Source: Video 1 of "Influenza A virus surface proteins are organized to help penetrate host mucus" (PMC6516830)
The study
The authors put site-specific fluorescent tags on influenza A virus proteins and image intact particles to study how the surface proteins are arranged and how particles interact with sialic acid, the receptor. Hemagglutinin (HA) binds sialic acid; neuraminidase (NA) cleaves it.

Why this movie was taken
It is part of the motility assay. Labelled virus (A/WSN/1933 carrying the M1 of A/Udorn/1972, a strain that makes filamentous particles of varying length; NA apparently wild type, though the caption does not say) is bound to a PEG-passivated coverslip coated with fetuin, a sialic acid-bearing protein. There are no cells. HA is blue, NA is red. Imaging is by total internal reflection fluorescence at room temperature. The movie is a montage of 15 separate cropped panels in three rows, all at the same scale, some with more than one particle. Images are 30 s apart; 61 frames would cover about 30 min if each is one time point. No clock is printed. Scale bar 2 µm.

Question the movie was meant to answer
What, if anything, do the particles do on this surface over time, and does it relate to where HA and NA lie on each particle?

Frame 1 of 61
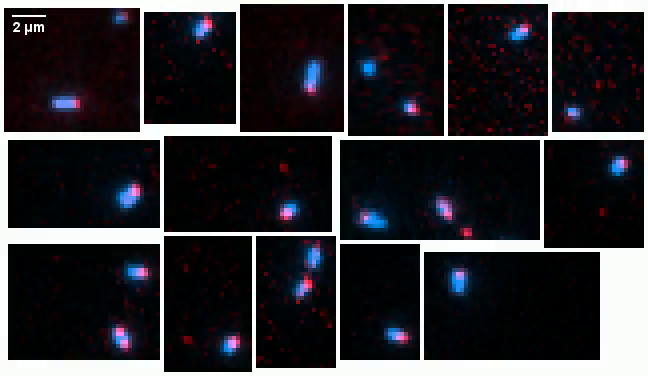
Influenza particles sit on a lawn of fetuin, held by many weak, short-lived bonds between hemagglutinin (HA) trimers and sialic acid. Neuraminidase (NA) tetramers cut the same sugars, so each virion both grips its substrate and destroys it. With no cells, motors or ATP here, any sustained travel would have to draw on thermal motion biased by this binding and irreversible cleavage. The Udorn M1, the matrix protein under the envelope, favours elongated virions; the longest here measures about 1.9 µm and most of the others about 0.8 to 1.5 µm, all widened by optical blur.

The two proteins are not evenly mixed. HA covers most of each body, while NA is concentrated toward one end in most elongated particles, in line with the NA clusters that electron cryotomography finds at one pole of Udorn virions [PMC3532595]. Exceptions matter as internal comparisons: one virion in the two-particle panel at lower left carries NA near both ends, and a few compact particles show little NA. In the shortest particles, diffraction blurs the arrangement.

Two virions appear twice and count once each: the second in the top row is also the lower one in the bottom row's third panel, and the second in the middle row is shown mirrored as the second in the bottom row.

A polarized virion could deplete receptor mainly beneath its NA-rich pole, leaving fresh sialic acid under the HA-rich end and probably favouring new bonds there. This single frame shows attachment and polarity; it cannot yet show movement or receptor loss.

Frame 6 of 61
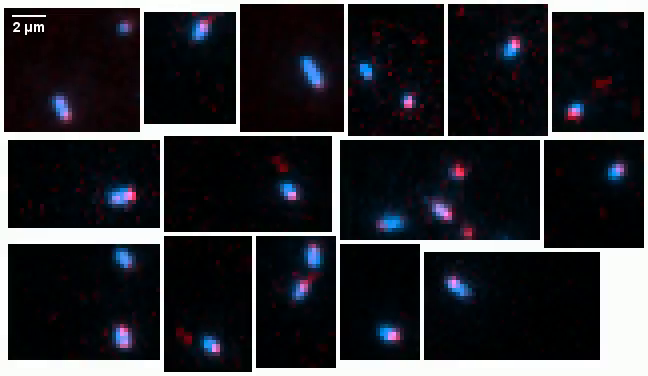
Several polarized virions are now creeping toward their HA-rich ends, with NA trailing. In about 2.5 min, the left virion in the three-particle panel, the upper of the pair at lower left, the fifth in the top row and the second in the middle row (with its mirrored copy below) each shift roughly 1 µm. The pace is uneven: the upper lower-left virion makes about 0.8 µm of its advance in the last 30 s, while others creep in smaller steps. Headings differ between panels, and the other member of the lower-left pair stays put, which argues against stage drift or flow.

Many virions also pivot while staying attached: the long one in the first panel swings about 45° with little net travel. Weak HA bonds probably break and re-form at different points, letting thermal motion turn the body, while NA cleavage at the rear would make backward steps less likely to be held. Receptor loss itself is not visible.

The virion with NA near both ends turns but barely advances, fitting this idea. Yet some polarized particles also stay nearly put, so polarity alone does not guarantee early travel. A compact NA-bright particle newly appears in the three-particle panel, probably landing from solution.

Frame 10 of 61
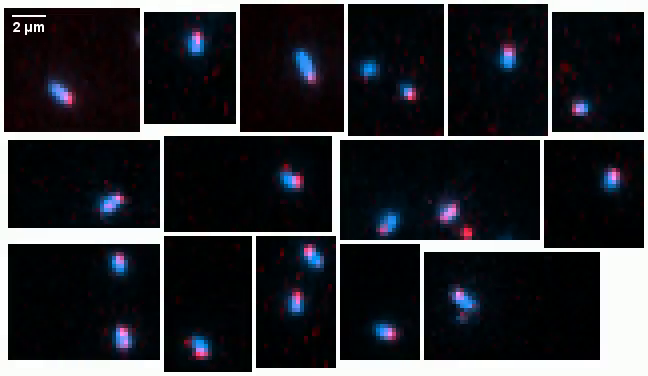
Polarized virions keep advancing HA end first, now in more panels, which strengthens the ratchet idea. In 2 min the first-panel virion, its neighbour (the one repeated as the lower of the pair in the bottom row's third panel), the single particle at the left of the middle row and the virion in the last panel each move about 0.8 to 0.9 µm, NA trailing. Their headings differ, and the step-by-step path still fits many HA bonds exchanging while NA probably clears sugar behind.

Polarity sets a bias, not a fixed track. The upper lower-left virion, an earlier traveller, swings its NA pole by more than 90° with little net travel, so its HA end now faces a new way. The left virion of the three-particle panel also mostly turns. The virion with NA near both ends stays put.

Attachment can be lost: in the three-particle panel, the compact NA-bright particle above the central virion shifts, then vanishes within 30 s, probably released, though joining its neighbour cannot be excluded.

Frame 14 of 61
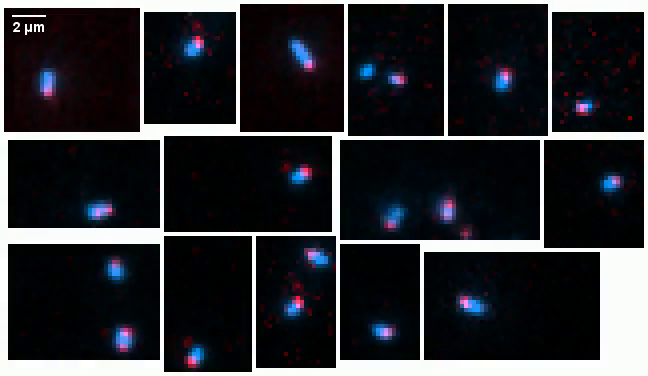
Polarized virions continue HA end first, though the bias is clearly statistical. Over 2 min, the first-panel virion advances about 1 µm, then swings so its HA end points a new way. The fifth virion in the top row covers roughly 1.4 µm, about half of it in the first 30 s, and slows. Such uneven progress fits a changing number of HA bonds. The long third top-row virion also slides about 0.7 µm HA-first.

The top row's pair offers an internal comparison: the NA-tailed particle travels about 1 µm, while its neighbour, with HA but little detectable NA, stays almost still. Without cleavage, rebinding probably holds it in place, though it is only one compact particle.

One virion goes against the rule: the second in the middle row, with its mirrored copy below, shifts about 0.5 µm toward its NA end while turning. Pivoting may explain part of this; otherwise, enough sialic acid probably remains behind it to hold backward steps. The virion with NA near both ends still stays put.

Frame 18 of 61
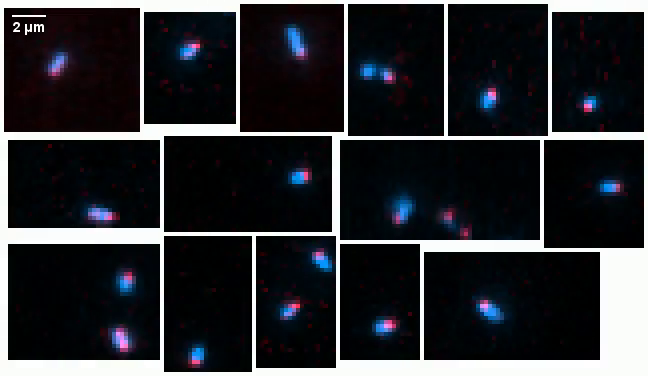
Steering and travel now link up: after a virion pivots, it goes where its HA end points. The first-panel virion pauses for about 30 s, then advances roughly 1.2 µm along the heading its earlier swing set. The upper lower-left virion, which had reversed its polarity, now moves about 1 µm the new way while still pivoting, toward its HA side. This fits thermal rotation choosing the heading and rear cleavage biasing the steps. The fifth top-row virion and the one in the last panel also go more than 1 µm with NA trailing, and the long third top-row virion adds about 0.8 µm HA-first.

The NA-tailed member of the top-row pair nearly reaches its still NA-poor neighbour. The virion with NA near both ends only pivots, and several polarized virions barely move.

The central virion of the three-particle panel turns, then loses roughly three quarters of both its HA and its NA signal within a minute, leaving a faint spot. Its left neighbour stays bright, so focus is not the cause. Because TIRF sees only near the glass, most of the body has probably lifted off, leaving the virion partly tethered.

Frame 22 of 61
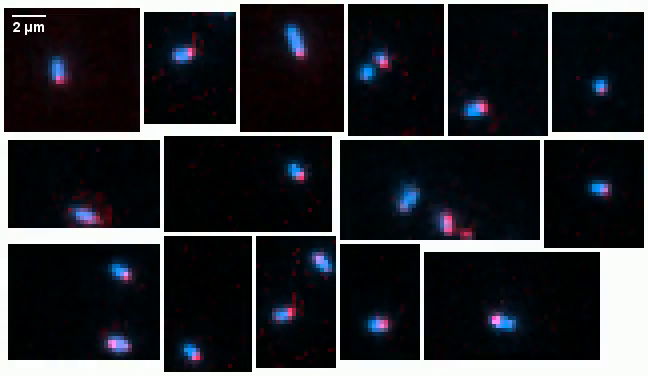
Several virions advance HA end first even where new obstacles or swings change their course. Over 2 min, the fifth and sixth top-row particles, the first in the middle row and the one in the last panel each move about 1 µm with NA trailing. The fifth alternates longer and shorter steps, again suggesting that bond number sets the pace.

The NA-tailed member of the top-row pair meets its NA-poor neighbour, then turns and slides along it by about 1 µm; the two are still side by side. The neighbour stays fixed, so it is not dragged along. The upper lower-left virion swings its NA pole by about 100° again and edges about 0.6 µm toward its newly turned HA end. The virion with NA near both ends turns without travelling, and the long third top-row virion, which had been sliding, stops.

The central virion of the three-particle panel regains an elongated HA and NA signal, almost vanishes in both within 30 s, then regains them. This supports a partly tethered body rocking in and out of the TIRF field, rather than permanent loss of protein.

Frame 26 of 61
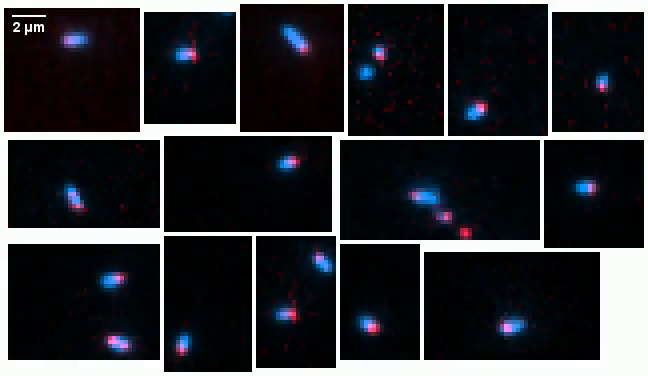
Polarized virions keep travelling HA end first, and the first-panel virion now shows that steering can be continuous. Over 2 min it follows a curved path of about 2.2 µm, its body rotating by nearly 90° while NA stays at the rear. Its HA bonds probably exchange fast enough to let the body swivel as it advances, so the heading drifts without a full stop.

The first middle-row virion turns by about 40° in the first minute, then goes about 1 µm toward its new HA side. The left virion of the three-particle panel also goes about 1 µm HA-first while turning. The second middle-row virion (and its mirrored copy below), an earlier exception, now shifts about 0.7 µm broadly HA-first, supporting a statistical bias rather than a fixed reverse mover.

Controls and pauses remain: the NA-poor particle in the top-row pair and the virion with NA near both ends barely travel, while the fifth top-row virion, earlier fast, stalls, perhaps from extra bonds or locally depleted receptor. The central virion of the three-particle panel loses HA and NA signal together and shrinks to a compact spot again, consistent with renewed lifting away from the glass.

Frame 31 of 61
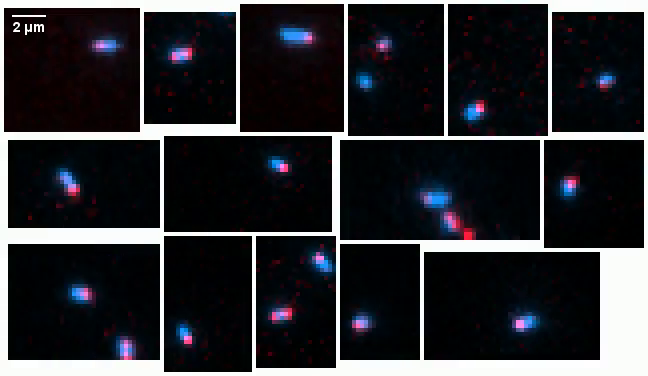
The most active polarized virions now sustain HA-first travel at about 0.7 to 0.8 µm/min. Over 2.5 min the upper lower-left virion, which earlier kept swinging its heading, covers about 2 µm at a fairly even pace with NA behind. The first-panel virion goes about 1.8 µm, wobbling through tens of degrees yet keeping HA ahead, and almost stops in the last 30 s. Fast HA bond exchange probably allows this swivel, while loss of sialic acid behind the virion disfavours return. The first and last particles in the middle row each advance about 1 µm.

Travel and turning remain separable: the long third top-row virion pivots roughly 40° with little net travel, and the fifth remains stalled.

The NA-poor particle in the top-row pair slides about 0.5 µm in the first minute, then stops. It is therefore not a strictly immobile control. The slide coincides with its NA-tailed neighbour finally pulling away, so that neighbour's NA may have thinned the sialic acid beside it; thermal bond exchange or undetected NA could also explain the shift.

The central virion of the three-particle panel re-elongates, meets the tip of its left neighbour, and separates again, with no lasting aggregation.

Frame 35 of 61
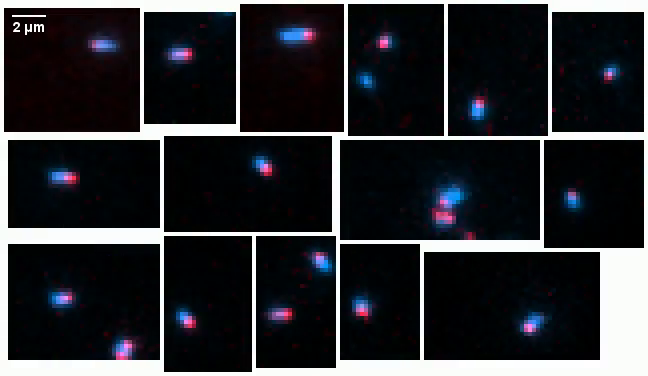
Travel remains intermittent: polarized virions start and stop, and those that move still go HA end first. The first-panel virion, among the fastest until now, halts with its polarity intact, so asymmetry biases steps but does not set their rate. More simultaneous HA bonds, or a patch of altered receptor density, could hold it. The upper lower-left virion keeps going, about 1.2 µm in 2 min, slower than before.

Other virions pick up. The fourth bottom-row particle, which had looked compact, turns until its HA side leads and NA trails, then shifts about 0.9 µm that way. The second in the middle row (with its mirrored copy below) mostly turns at first, then makes its roughly 0.9 µm HA-first shift in the last minute. The last virion in the middle row goes about 0.8 µm with NA trailing.

In the three-particle panel, the left virion edges about 0.7 µm HA-first while turning, and the central one alternates between compact and elongated, probably still rocking off the glass, and ends close beside its neighbour's NA pole. The NA-poor particle and the virion with NA near both ends barely travel.

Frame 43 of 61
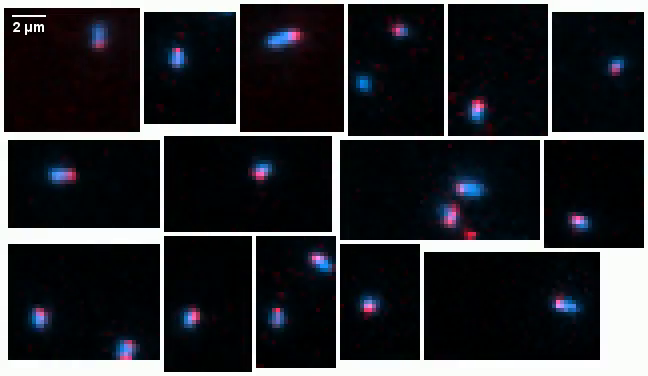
Polarized virions still split between travel and pivoting in place, and those that travel keep HA ahead. Over 4 min the last-panel virion covers a little over 2 µm, its body turning with its curving path, and slows in the final minute. The upper lower-left virion goes about 1.7 µm, the last one in the middle row about 1.4 µm and the NA-tailed member of the top-row pair about 1.1 µm, NA trailing. These speeds, about 0.3 to 0.6 µm/min, are below the earlier peak.

The long third top-row virion, which slid early on and then stalled, slides again about 0.8 µm HA-first, so a stall need not be permanent; a few lasting HA bonds may have released.

The first-panel virion and its neighbour swing by roughly 90° with little travel, suggesting torsionally loose attachment.

In the three-particle panel, the HA-rich virion pivots and moves about 1.4 µm HA-first, pulling its NA pole clear of its neighbour. The NA-poor particle and the virion with NA near both ends barely shift.

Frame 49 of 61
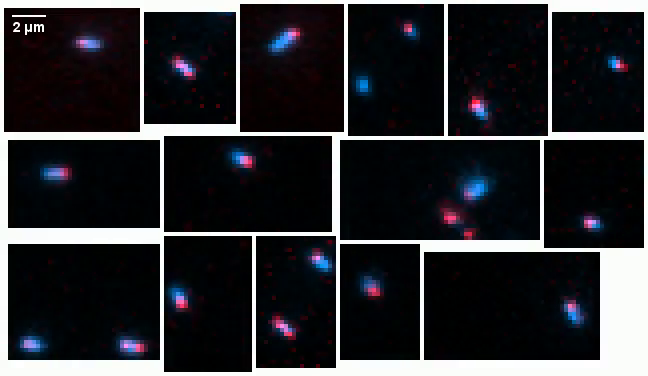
Steering by pivot and HA-first travel is clearest in the second middle-row virion (mirrored as the second in the bottom row). It swings by about 70° within 30 s and past 100° within a minute, then keeps moving broadly along its new heading, NA behind, for about 1.3 µm net over the 3 min. HA bonds probably turn over fast enough for rotation, while NA cleavage disfavours return.

The fourth bottom-row virion advances about 1 µm HA-first. The upper lower-left virion goes about 1.6 µm, swinging sideways toward the end.

The first-panel virion is a counterexample: it slips about 0.6 µm toward its NA end before it has turned far, and only then swings through more than 90°. Its rear receptors were probably not exhausted after several minutes of staying put, or other bonds briefly let go.

The sixth top-row particle and the virion with NA near both ends mainly rotate, and the NA-poor particle stays put. The second top-row virion goes about 0.7 µm and now shows some NA at the leading end too, though dim, noisy signal makes this uncertain.

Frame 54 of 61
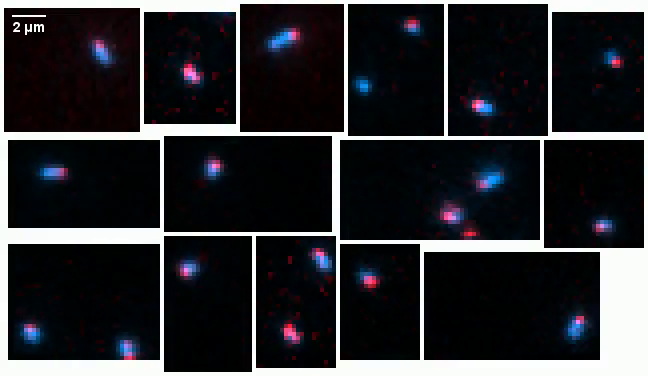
One virion now steers strongly as it travels. The second middle-row virion (mirrored as the second in the bottom row) hardly moves for the first 30 s, then covers about 1.8 µm HA-first along a curve, the body turning by more than 80° so that NA stays at the rear. HA bonds probably exchange fast enough to let the body swivel, while cleavage behind disfavours return.

The first-panel virion, which last slipped backwards, pivots by roughly 80° in 30 s, then moves about 0.7 µm HA-first before stalling. The last-panel and HA-rich three-particle virions advance about 1 µm with NA trailing, and the last middle-row virion about 0.7 µm.

The upper lower-left virion is the new exception: after its swing it shifts about 0.7 µm toward its NA end, so intact receptor probably remained there, although its HA and NA overlap at the start, which makes its polarity briefly hard to read. Its neighbour pivots steeply without travelling, and the NA-poor particle stays put.

The second top-row virion moves about 0.6 µm; its NA at the leading end fluctuates and remains uncertain.

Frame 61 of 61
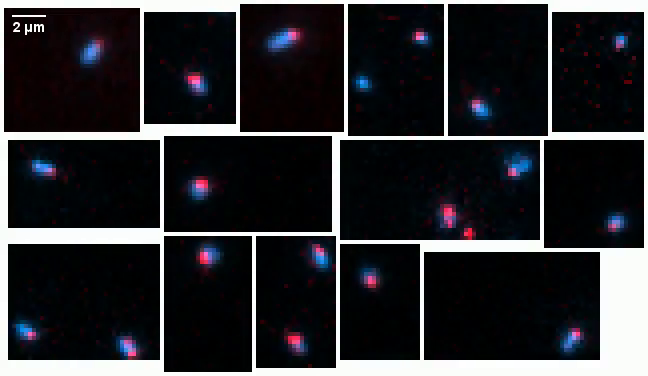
Many polarized virions are still going HA end first as the movie ends, while others have stalled with polarity intact. Over 3.5 min the HA-rich virion in the three-particle panel moves farthest, about 1.8 µm with NA trailing. The second middle-row virion (and its mirrored copy) goes about 1.4 µm, the sixth top-row particle about 1.1 µm, and the last virions of the middle and bottom rows about 0.8 µm each. The second top-row virion goes about 0.6 µm, its NA now clearest at the rear. The first middle-row virion takes nearly all of its 0.6 µm in one 30 s step, then stalls.

The long third and the fifth top-row virions and the fourth in the bottom row hardly move. The upper lower-left virion swings far past 90° with little travel, while the NA-poor particle and the virion with NA near both ends stay put. HA bonds thus seem loose enough for rotation, with NA cleavage behind probably rectifying thermal steps. Receptor loss is never imaged, and this movie has no inhibitor control; in a similar fetuin assay with another strain, an NA inhibitor immobilized the particles [PMC5366856].

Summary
Influenza virions grip the fetuin coat through many brief HA–sialic acid bonds while NA can cut the same sugar. With no motor present, thermal motion probably supplies the steps, and HA bond exchange with NA cleavage behind probably biases them. At 0 min most elongated virions carry NA toward one end. By 2.5 min several creep HA end first, in unrelated directions. By 6.5–8.5 min pivots are choosing new headings, and at 10.5 min an NA-tailed virion slides along an NA-poor neighbour, leaving it by about 13.5 min. From 10.5 to 15 min the fastest sustain roughly 0.7 to 1 µm/min, some along curves. Later travel is intermittent, with stalls, restarts and occasional NA-first slips (24–26.5 min). By 30 min the farthest travellers (the HA-rich virion in the three-particle panel, the upper lower-left virion and the last-panel virion) lie about 7–9 µm from their starts. The NA-poor particle and the one with NA near both ends have shifted only about 1 µm or less.

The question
The movie answers partly. It shows clearly that many virions travel and pivot, and that polarized ones usually move HA end first with NA trailing: in 14 polarized virions about 90% of 30 s steps longer than 0.25 µm point toward the HA end, against about 65% if the polarity is taken from a different time. Differing headings and particles that stay put argue against drift or flow. The bias is statistical: virions slipped NA-first at frames 14, 49 and 54, and the polarized upper virion in the bottom row's third panel barely moved. The NA-poor and two-ended virions support a role for polarity, but each is a single case. Two virions are shown twice, one of them mirrored, and the panels may be selected, so frequencies in the whole population cannot be estimated. Cleavage as the cause is untested here. In a similar fetuin assay with another strain, the NA inhibitor zanamivir immobilized the particles [PMC5366856], and biosensor work found that virus rolling depends on NA activity [PMC6107293].

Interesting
1. Virions often pivot by 90° or more without travelling, then follow the new HA heading (first panel, frames 14–18 and 49–51), or turn as they go (second middle-row virion, frames 43–54). Attachment may turn on a few exchanging HA bonds, making rotation the steering step. The pattern is clear, the cause is a guess. Track angle and position faster, varying receptor density or HA affinity.

2. The fifth top-row virion travels about 5 µm by 11 min, then stays within about 0.3 µm of that spot to the end, still polarized and still turning. Locally depleted receptor or a few long-lived bonds could trap it. The stall is certain, its cause unknown. Label sialic acid with a lectin afterward, or add an NA inhibitor or fresh receptor.

3. The central virion of the three-particle panel repeatedly dims in HA and NA together, within 30 s, and brightens again from about frame 12 to the end, yet stays within about 0.8 µm of its start. It carries more NA relative to HA than its neighbour, which travels 9 µm with NA at one end. It is probably lifting off while tethered, perhaps because it has thinned its own receptors. The dimming is clear and focus is unlikely, since the neighbour stays bright; the tether is moderately sure. Alternate TIRF with epifluorescence.

